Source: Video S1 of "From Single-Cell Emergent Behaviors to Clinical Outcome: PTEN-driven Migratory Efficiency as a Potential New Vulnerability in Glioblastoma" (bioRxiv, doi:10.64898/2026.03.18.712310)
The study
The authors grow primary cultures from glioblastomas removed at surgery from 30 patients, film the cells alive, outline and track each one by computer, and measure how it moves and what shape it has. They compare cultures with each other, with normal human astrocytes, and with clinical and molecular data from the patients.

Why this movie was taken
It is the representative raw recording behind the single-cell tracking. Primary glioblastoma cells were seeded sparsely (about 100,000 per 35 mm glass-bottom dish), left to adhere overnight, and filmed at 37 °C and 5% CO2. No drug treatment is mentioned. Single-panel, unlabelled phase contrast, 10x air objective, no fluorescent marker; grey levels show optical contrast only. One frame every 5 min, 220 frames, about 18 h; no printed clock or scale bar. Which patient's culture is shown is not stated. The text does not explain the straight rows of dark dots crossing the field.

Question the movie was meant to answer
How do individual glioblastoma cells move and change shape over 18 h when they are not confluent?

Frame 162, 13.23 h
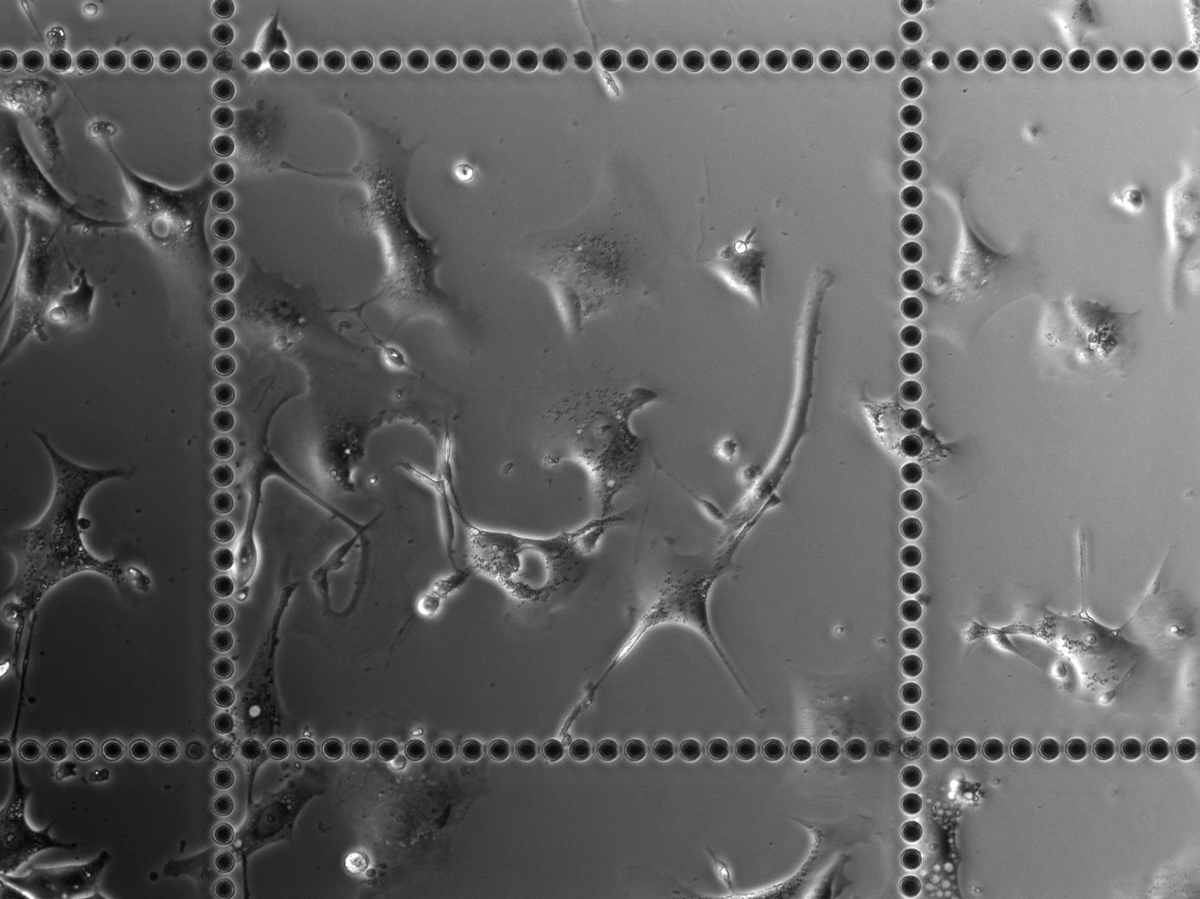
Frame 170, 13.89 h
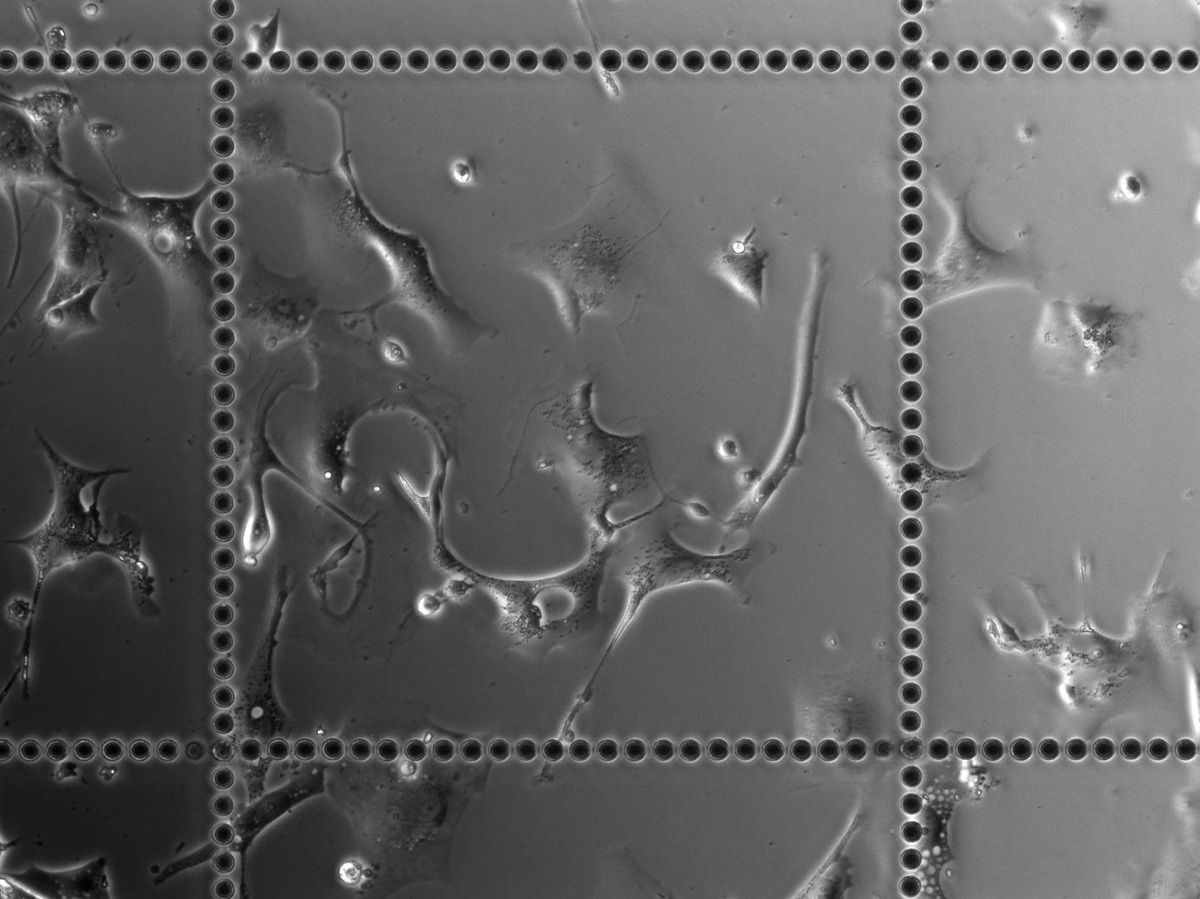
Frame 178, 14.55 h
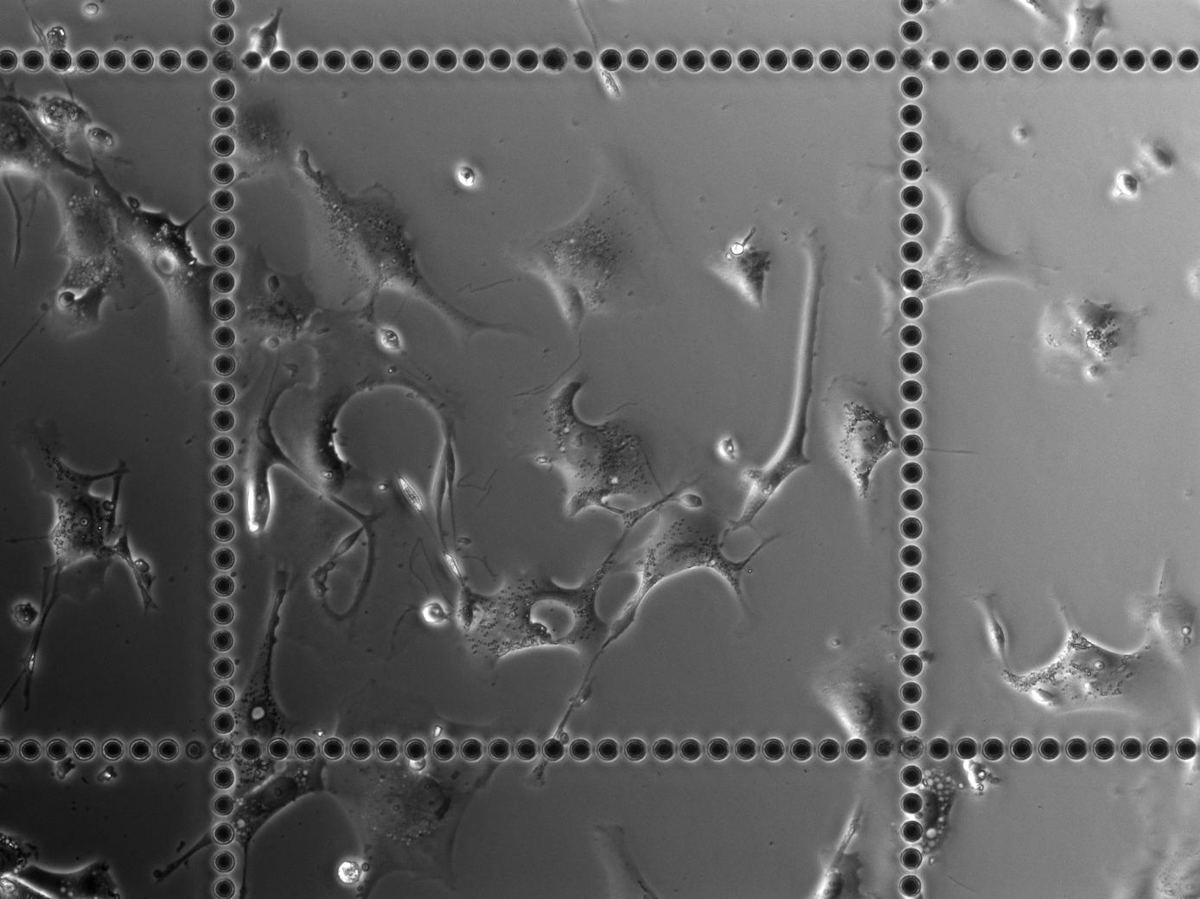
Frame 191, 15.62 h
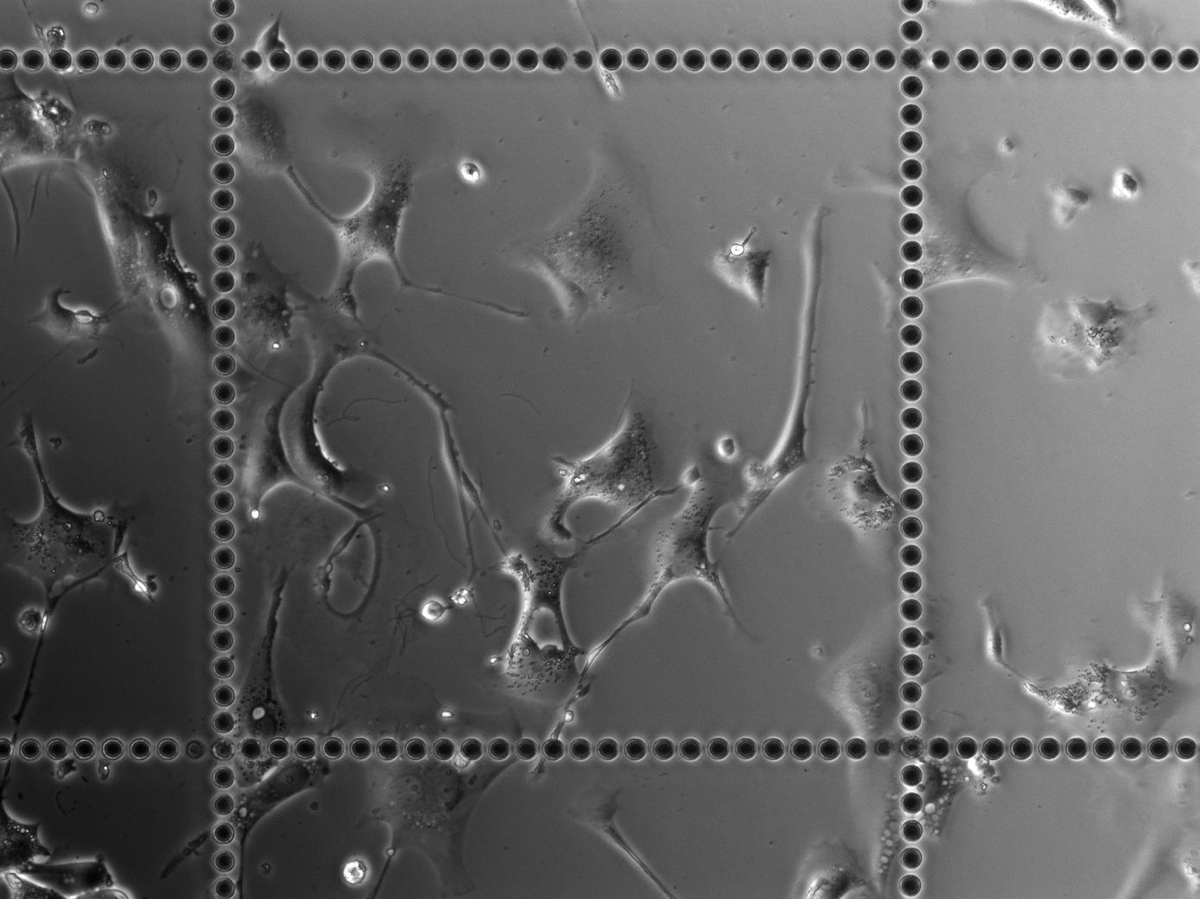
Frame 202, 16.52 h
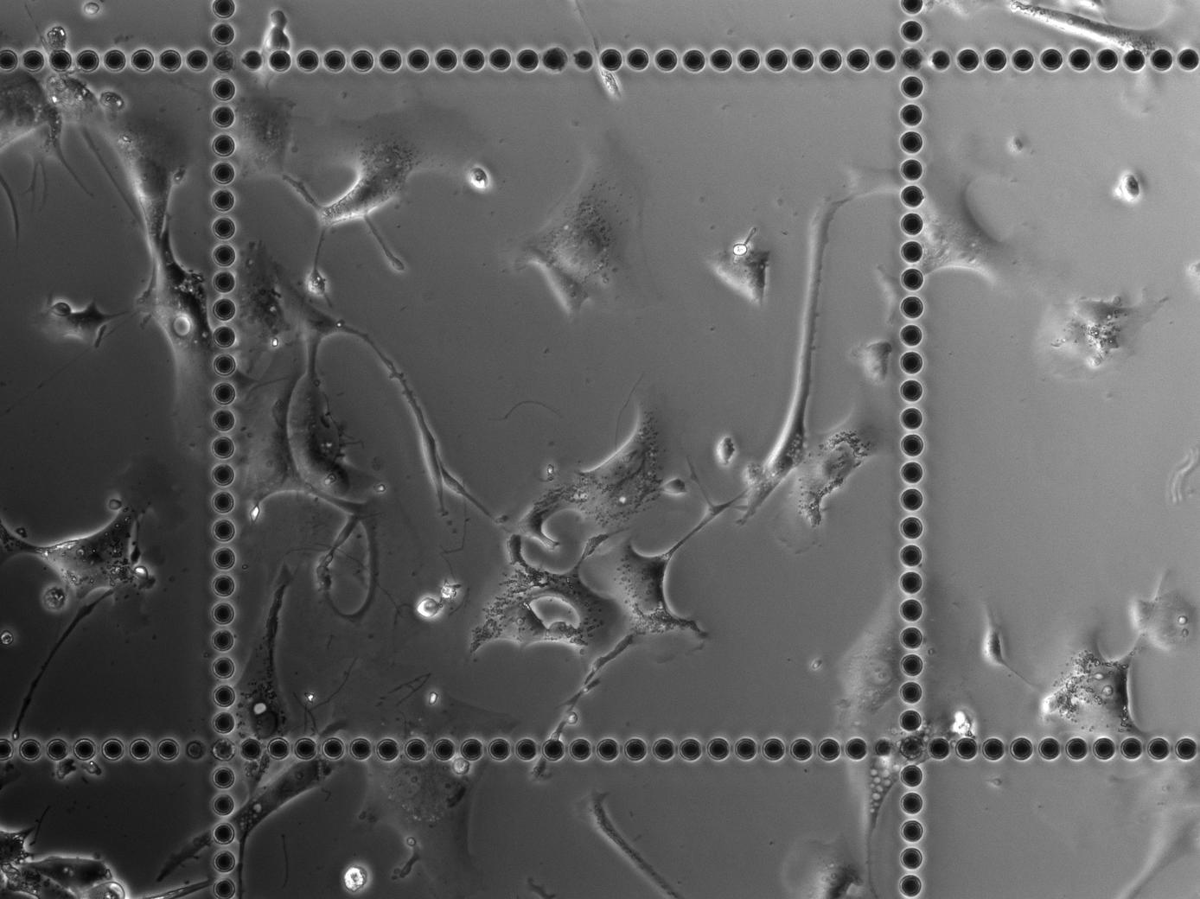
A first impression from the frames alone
Hair-thin curved filaments, not obviously joined to any cell, appear late, and one seems to lengthen in place. From about 13.2 h the close-ups show several fine, curved filaments lying free on or above the glass; I do not see them in the early close-ups. One between the upper-left and central cells is in about the same place from 15.9 to 18.0 h and looks markedly longer at the end. They are curved and slack, unlike the taut straight retraction fibres elsewhere. Possible sources are filamentous microbial growth, shed retraction fibres, or settling fibres (inference). Microbial growth would matter for interpreting late motility; shed membrane would be a new cell product. The notes do not mention them.

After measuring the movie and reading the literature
Probable bacterial filaments growing in a glioblastoma movie
Loose thin threads appear late in this film of brain-tumour cells, and one, followed cleanly, grows about fourfold in under three hours and breaks, which makes unreported bacterial contamination the likeliest but untested explanation.

What cannot be settled comes first: no stain or culture identifies these threads, no independent field is available, and an attempted length control on a static cell-attached fibre failed. The identity below is therefore an inference.

Late in the film, slender dark threads drift among the glioblastoma cells, fold at sharp corners, tangle and come apart. Many touch no cell, unlike the taut tethers that the tumour cells stretch and retract.

Five threads were followed. One gives a long clean record: on bare glass it lengthens from 30 px at frame 186 to 98 px at frame 204, loses a piece, and reaches 130 px by frames 214-219. Its doubling time is 55 min before the break and 67 min until frame 214; then it almost stops. Exponential and linear growth cannot be separated before the break, and a straight line fits the whole record better. Its width and contrast hold at all four frames tested, so it is not simply tilting into focus. Two others lengthen over short records, from 51 to 75 px and from 55 to 73 px, with several mistraced frames. A fourth lengthens while partly hidden by a cell halo, then stays at 80-89 px for 80 min. The fifth has two usable frames.

To test lateness, 120 dark-line patches, 30 per quarter of the movie, were shuffled and scored without frame labels. Loose threads were found in 0, 0, 4 and 13. Patches repeat threads, so this is not a count of individuals. The earliest hit is frame 137, before the reader's start. Three unscored automatic counts gave little or no rise because cell edges dominate them.

The likeliest explanation is contaminating bacteria, either chains of rods or cells elongating without division. A shed cell fibre should not grow fourfold away from its cell, though the thread that stopped growing could be one. Penicillin, streptomycin and amphotericin B in the culture medium count against a fungus and require a resistant or filamenting bacterium. Antibiotic-induced bacterial filaments over 100 um long and rod-shaped contaminants of primary human cultures are known.

The preprint does not mention the threads, and the figures and supplement pages viewed do not show them. Video S2 is the same field.

What remains is a caution about one published recording. Whether other dishes are affected, or whether the tumour cells respond, was not tested.

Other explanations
Shed retraction or migrasome-bearing fibres (about 6%): FOR, cells retract often; filament B starts beside a cell and later holds constant length, so for B alone this is not excluded. AGAINST, filament A grows 4.3-fold touching no cell, at constant width, and fragments. Fungal hyphae (about 6%, within the microbial share): FOR, filamentous growth. AGAINST, flexing, fragmentation, no clear branching, amphotericin B in the medium. Debris or textile fibres (about 4%): FOR, threads first appear by drifting into view, and the f100-112 rod may be debris. AGAINST, lengthening and breakage of A. Focus or tilt artefact (about 2%): FOR, it could explain small changes such as those of the two short traces. AGAINST for A, constant width and contrast at 4 of 4 frames. Tumour-derived rather than laboratory bacteria: not distinguishable by imaging; about 2%.

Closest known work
Nearest: PMC7496648 (opened, passages): rod-shaped Brevibacillus brevis contaminating primary human cell cultures, identified by plating and 16S. Same: rod bacteria in primary culture. Differs: identified organism, keratinocytes, no filmed thread growth in the passages read. PMC13719150 (opened): contamination risk in primary cultures from surgical specimens; colorectal, not filmed. PMC6274349 (opened): aztreonam-treated E. coli filaments exceed 100 um; same growth form, deliberate and under flow. PMC13506060 (opened): bacterial chains lengthen and buckle in liquid crystal. PMC10826056 (opened): glioblastoma retraction fibres and migrasomes, the cell-derived rival; no growing free threads in the passages read. PMC8784867 (search listing only): microbial contamination of patient-derived organoids. What is left as new is only this instance: probable contamination in this one published glioblastoma motility movie.

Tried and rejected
Unscored whole-field counts: the first rose only slightly (dark 7.8 to 8.7 per frame, with a bright control higher); the second did not rise (8.6 to 7.8, despite 83-93% recall of injected lines); the third rose mildly, 11 to 17. All are dominated by cell edges. First automatic tracing of four more threads and of a static fibre control failed; a seeded rerun gave two short usable traces and one of two frames, with several mistraced frames. Pure exponential growth over the whole of A was rejected. Filament B as a second clean growth curve was rejected. Any effect on tumour-cell motility was not measured.

